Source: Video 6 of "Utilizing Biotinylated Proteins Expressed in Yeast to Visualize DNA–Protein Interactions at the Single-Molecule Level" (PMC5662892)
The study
The authors purify biotinylated proteins from budding yeast, label them with streptavidin-coated quantum dots (Qdot 705), and image them with DNA in flow cells by TIRF microscopy. There are no cells in the field.

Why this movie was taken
It belongs to the set on the yeast origin recognition complex (ORC) and lambda DNA carrying inserted replication origins. From file order and appearance, this is probably the DNA channel for lambda-ARS1 (49,340 bp, one inserted origin, ARS1); the exact substrate and channel are not labelled. Each molecule is tethered to the coverslip by one biotinylated end. Double-stranded DNA is stained with SYTOX Orange (532 nm laser), shown in grey. Qdot-labelled ORC (0.5 nM) was imaged in a separate channel (405 nm laser). Flow is 100 µl/min, drawn left to right in the paper's scheme. Single panel, 21 frames; methods give 100 ms exposure and 100 ms interval, but no clock is printed. Scale bar 10 µm.

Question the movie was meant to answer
Where do the DNA molecules lie, and how do they look and behave under flow, as a reference for locating bound protein?

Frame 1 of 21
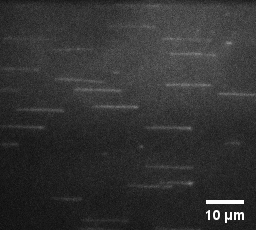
Each line is a single DNA molecule, probably a lambda-ARS1 construct, held to the coverslip by one biotinylated end and drawn out by flow. Drag pulls against the coil's entropic elasticity, so tension is highest at the tether and falls to zero at the free end. SYTOX Orange intercalates between base pairs, so brightness roughly reports DNA per unit length. In yeast, ORC binds origins such as ARS1 and helps load the MCM helicase. Here the DNA serves as a map for locating Qdot-labelled ORC, which is imaged separately and cannot be judged from this channel.

The molecules are already stretched: about twenty lie nearly parallel, and many complete ones span roughly 12 µm. An unstained 49,340 bp duplex would measure about 16.8 µm, so they reach around 70% of that length, less relative to the true contour because intercalation lengthens DNA. Several brighten toward the downstream end, as expected if the slack free end packs more DNA per micrometre, though one frame cannot prove which end is tethered. Shorter lines and compact spots are probably broken, partly stuck or collapsed DNA. The offset pair low in the field is probably two overlapping neighbours. Later frames can test this, since free ends should fluctuate more than tethers.

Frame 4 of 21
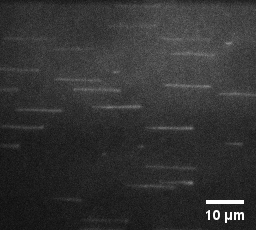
The DNA molecules keep fluctuating around a steady stretch, as flow drag pulls them out while thermal kicks and entropic recoil keep changing their length. In one central molecule the downstream end reaches out by roughly 0.7 µm, draws back and reaches out again, while its upstream end stays within the blur. Other downstream ends lengthen or shorten by up to about 1 µm without moving in step, so local Brownian motion is a better explanation than a pulse in the flow. This supports upstream tethering, as expected if tension falls toward the free end, though several upstream ends are too dim to place exactly.

Some molecules also tilt slightly, and the short one low on the downstream side straightens, probably as sideways bends relax. No molecule clearly breaks or detaches. For mapping ORC, this means positions near the tether should be steadier than those near the free end, where distance along the line converts less reliably to base pairs.

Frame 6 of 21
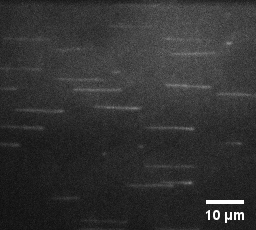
The DNA molecules now show their sideways freedom: flow holds the average stretch near 12 µm, while thermal motion swings the slack downstream part of each chain across the flow. The central molecule's free end crosses from one side of its axis to the other, by roughly 0.4 µm, while its upstream end moves much less. A long molecule nearer the downstream side swings about 0.6 µm the opposite way. A change in flow direction would tilt both alike, so independent fluctuation fits better, and the pivoting strengthens the case for upstream tethers.

In the overlapping pair, the upstream partner loses its bent tail while the other barely moves, which supports two separate molecules. A partial molecule at the upstream edge fades and returns one frame later. That recovery argues against bleaching; the DNA probably rose briefly out of the shallow TIRF excitation layer, or blurred by moving during the exposure. No molecule clearly breaks or detaches.

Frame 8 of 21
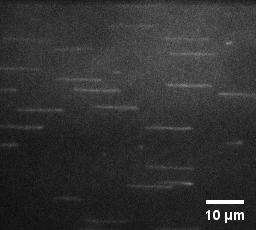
The DNA molecules continue to relax and re-extend one by one, as expected for independent coils fluctuating about a constant drag. The central molecule's free end recoils by about 0.8 µm within a single frame, bending aside as it does so. It then comes back into line but stays short, probably because slack collects near the low-tension end. A long molecule nearer the downstream side levels out meanwhile, and another lower down tilts further.

Dim stretches also come back. The upper downstream molecule regains most of its faint half, so that half was probably DNA briefly outside the TIRF layer or motion-blurred, not missing DNA. A bent line on the upstream side recovers only from about 9.5 to 10.4 µm, inside the 9.5–11 µm it has spanned since the start. It therefore still reads shorter than its 12 µm neighbours and remains a candidate for broken or partly held DNA.

Several apparent upstream ends shift by up to 0.5 µm, in both directions. That probably reflects faint, stretched DNA slipping below detection, so a visible upstream end is only an approximate zero for mapping ORC. No detachment is visible.

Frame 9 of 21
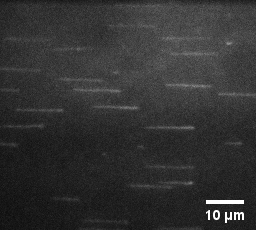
The DNA molecules keep exchanging slack for extension individually, with no change in average stretch. The long molecule midway down the downstream side loses its slight waviness and lies level, its free end reaching about 0.5 µm farther. Drag has probably pulled out slack left by an earlier thermal bend. A molecule higher on that side also reaches almost 1 µm farther, while several neighbours hold their downstream ends nearly still, which again argues against a shared pulse of flow.

That upper molecule keeps its average brightness as it lengthens, as expected, since spreading the same DNA over a few percent more length should dilute the SYTOX Orange signal only slightly. The molecule just above it, which had regained its faint half, loses over 40% of its brightness there within one frame, so the recovery was a passing fluctuation, probably from motion blur or a rise away from the surface. Brightness in a single frame is therefore a poor measure of local DNA density, and averaging frames would give a safer map for ORC. No molecule visibly breaks or detaches.

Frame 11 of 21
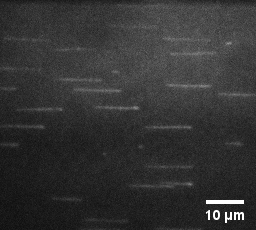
The DNA molecules are giving back some of the extension that drag had pulled out. The long molecule midway down the downstream side, which had just reached farther, retracts its free end by about 0.7 µm over two frames while its upstream end stays put. Entropic recoil acting against steady drag would do this. A partial molecule at the upstream edge shortens similarly, yet a short one low on the upstream side lengthens by roughly 0.7 µm, so the flow itself has probably not weakened.

The central molecule's free end brightens into a compact tip, which fits slack DNA gathering where tension is lowest, although a brief approach to the surface could also brighten it. In the overlapping pair, the downstream partner's free end swings about 0.4 µm toward its neighbour, so the two now nearly read as one line. Their earlier independent motion argues for optical overlap, not joining, and a Qdot-ORC there could not be assigned safely to either molecule. No molecule visibly breaks or detaches.

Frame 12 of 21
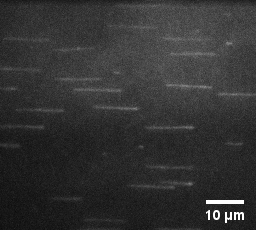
Drag is pulling slack back out of some DNA molecules while others recoil, so each tether still fluctuates independently about the same mean stretch. The long molecule midway down the downstream side recovers in a single frame the roughly 0.7 µm its free end had just lost, with its upstream end nearly still. This reversibility fits an intact chain trading entropic recoil against drag. The lowest complete molecule shortens by a similar amount, so stronger flow is unlikely.

A bright molecule above the first swings its free end aside by about 0.4 µm, pivoting about its upstream end. The central molecule's compact tip fades without that end advancing, which weakens my reading of gathered slack; a brief approach to the surface is at least as likely.

The overlapping pair again shows two lines, running side by side for several micrometres, confirming that their near-merger was optical. No molecule visibly breaks or detaches.

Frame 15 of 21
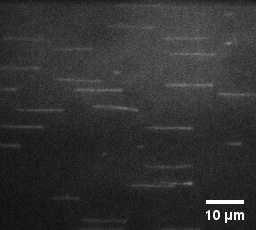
The DNA molecules keep sampling different shapes about the same drag-set stretch. Soon after the last note, the central molecule's free end reaches about 0.9 µm farther, stays out for two frames, then recoils fully by now as its downstream half bows about 0.5 µm to one side. Part of that shortening may be contour diverted into the bend. While this molecule was extending, the long one midway down the downstream side shortened by roughly 0.4 µm and stayed short, again arguing against a flow pulse.

The bright molecule above it swings its free end back, out and back again over three successive frames, by about 0.3 µm, with its upstream end nearly fixed. Such reversals suggest that some motion is as fast as the 200 ms sampling or faster, so ORC can be placed on a moving tip only if both channels are recorded together. They evidently were: in the companion Qdot movie of this field, a Qdot near this molecule's free end makes the same swings in the same frames. The pair's near-merger recurs, still consistent with optical overlap. No molecule visibly breaks or detaches.

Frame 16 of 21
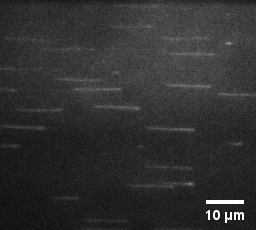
The DNA molecules keep trading slack for extension, but several now swing sideways in the same direction. The central molecule loses its bow, and its free end comes back about 0.5 µm toward the axis while reaching roughly 0.5 µm or more farther. This fits the earlier guess that the bend had stored some contour. The bright molecule on the downstream side does the reverse, tilting by about 0.4 µm as its free end recoils about 0.7 µm.

The two long molecules below it, and one at the upstream edge, tilt the same way. A slight sideways disturbance of the flow is therefore possible, but other molecules stay nearly level and the central one moves oppositely, so coincident thermal motion remains likelier.

Two faint molecules on the upstream side dim, and one of them drops out of view over about 3 µm toward its free end. Visibility in a single frame therefore limits not only where a tether can be placed but also where a DNA molecule appears to stop. No molecule visibly breaks or detaches.

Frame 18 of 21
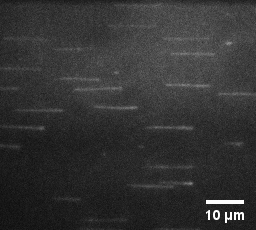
The DNA molecules that had swung sideways together now relax back toward the flow axis, as drag straightens bends left by thermal motion. The long molecule midway down the downstream side and the fainter one below it stay tilted for one more frame, then both level out, their free ends returning about 0.4–0.5 µm. That shared timing keeps a slight sideways flow disturbance possible. One complete molecule on the upstream side, however, tips the opposite way by about 0.5 µm and does not level out, so a uniform change of flow direction does not explain everything.

Extension still varies independently: the central molecule's free end recoils by about 0.6 µm, while a faint molecule near the top reaches nearly 1 µm farther.

The upstream-side molecule that had dropped partly out of view shows its whole length again, so that loss was one of visibility, not breakage. The overlapping pair blurs together, then separates again into two lines. No molecule visibly breaks or detaches.

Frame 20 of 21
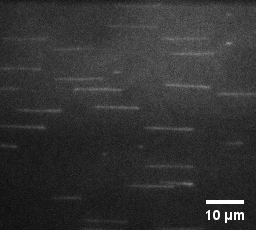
The DNA molecules swing sideways again, but not together, which weakens the slight flow disturbance I kept open earlier. The long molecule midway down the downstream side tilts gradually, by about 0.2–0.3 µm, and the bright one above it tilts the same way by about 0.4 µm only in the latest frame. A complete molecule on the upstream side had meanwhile swung its free end the opposite way, by about 0.4 µm, and stays there. A molecule higher up tilts and levels within those same two frames. A shared current should move them together, so independent thermal bending under steady drag fits better.

Extension is just as uncoordinated. The oppositely tilted upstream-side molecule has its free end about 0.8–1 µm farther out, probably as drag pulls out slack, while its upstream end holds nearly still. It has measured close to 12 µm or more throughout, so this is a fluctuation of a full-length tether, not hidden DNA coming into view. Meanwhile a partial molecule at the upstream edge recoils by nearly 1 µm. No molecule visibly breaks or detaches.

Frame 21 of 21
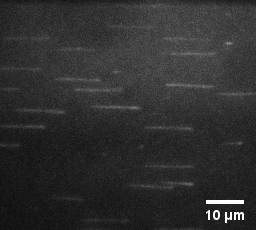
The DNA molecules end the movie as they began, each tethered coil fluctuating independently about the stretch set by drag. The bright molecule on the downstream side swings partly back toward the flow axis as its free end reaches about 1 µm farther, while its upstream end stays fixed. Drag has probably pulled out slack left by its last bend. A molecule on the upstream side extends by a similar amount, yet another above it recoils by roughly 0.7 µm, so the flow has probably not strengthened.

The bright molecule is at least as bright near its tether as at its tip, so the downstream brightening I expected from slack DNA is not general; height in the TIRF layer probably matters too.

Over roughly 4 s at the stated timing, no complete molecule clearly breaks or detaches. The DNA therefore gives a stable reference for ORC, though one limited by faint upstream ends and free ends that wander by up to about 1 µm.

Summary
Each DNA molecule is probably a lambda-ARS1 construct held at its upstream end. Flow drag stretches it against entropic elasticity, leaving the low-tension free end most mobile. Over 21 frames (about 4 s at the stated 200 ms spacing; no printed clock), complete molecules held a steady median near 12 µm, about 70% of the unstained contour length. Around that mean, free ends reached out, recoiled and swung sideways. The central molecule recoiled by about 0.8 µm at 1.2 s, extended by about 0.9 µm near 2.4–2.6 s, and recoiled again by 2.8 s. Several molecules tilted the same way at about 3.0 s and relaxed by 3.4 s, but later swings went opposite ways, and over the whole movie tilts were uncorrelated between molecules, favouring independent thermal motion over changing flow. Faint segments appeared and disappeared, probably through motion blur or movement within the TIRF layer. The overlapping pair merged optically and separated again. No complete molecule clearly broke or detached, and mean stretch showed no obvious trend.

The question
The movie answers well for the DNA itself. It shows where about twenty DNA molecules lie: their axes persist in frames 1, 8, 12, 16 and 21. It also shows how they behave: steadily stretched, with free ends that wander by up to about 1 µm (frames 8, 12, 16 and 21). Upstream tethering is supported by the steadier upstream ends, though flow was never stopped or reversed. The companion Qdot movie of the same field agrees: along-flow jitter is usually about 0.1 µm for Qdots near mid-molecule and 0.2–0.3 µm for most near free ends. Those Qdots move in step with the DNA tips in the same frames, so the channels were recorded together and the DNA is a usable frame-by-frame reference. Faint ends (frame 16) and the overlapping pair (frames 1 and 12) still limit it. This channel alone cannot show ORC binding, ARS1's position or substrate identity.

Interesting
1. One upper, upstream-side molecule has a bright interior spot fixed in place throughout the movie, including frames 1, 12, 16 and 21. In the companion movie a Qdot sits there and moves only about 0.03 µm, less than other mid-molecule Qdots. Similarly bright or brighter Qdots elsewhere leave no such DNA spot, so leakage alone is unlikely. The DNA is probably pinned to the surface there, perhaps through the Qdot, or locally compacted. Reversing flow and repeating without ORC would separate these.

2. Free ends alternately extend, recoil and swing. Earlier work on DNA tethered in shear flow described large extension fluctuations from a continual recirculating motion, called cyclic dynamics (reviewed in PMC12377632). Something similar is possible here, but 4 s is too short to show it. Longer, faster recordings at several flow rates could test it by correlating length, tilt and brightness.

3. Several molecules carry two or three Qdots in the companion movie, more than one ARS1 per molecule would predict if each marks origin-bound ORC. Yeast ORC can diffuse along DNA and halts at origins (PMC7998030), so non-origin binding is possible, as are a multi-origin substrate or free Qdots sticking. Knowing the substrate, and comparing DNA without an origin, would decide. Separately, some lines stay short (about 4, 7.5 and 10.5 µm), probably broken or partly stuck DNA, and two compact spots coincide with nearly fixed Qdots.

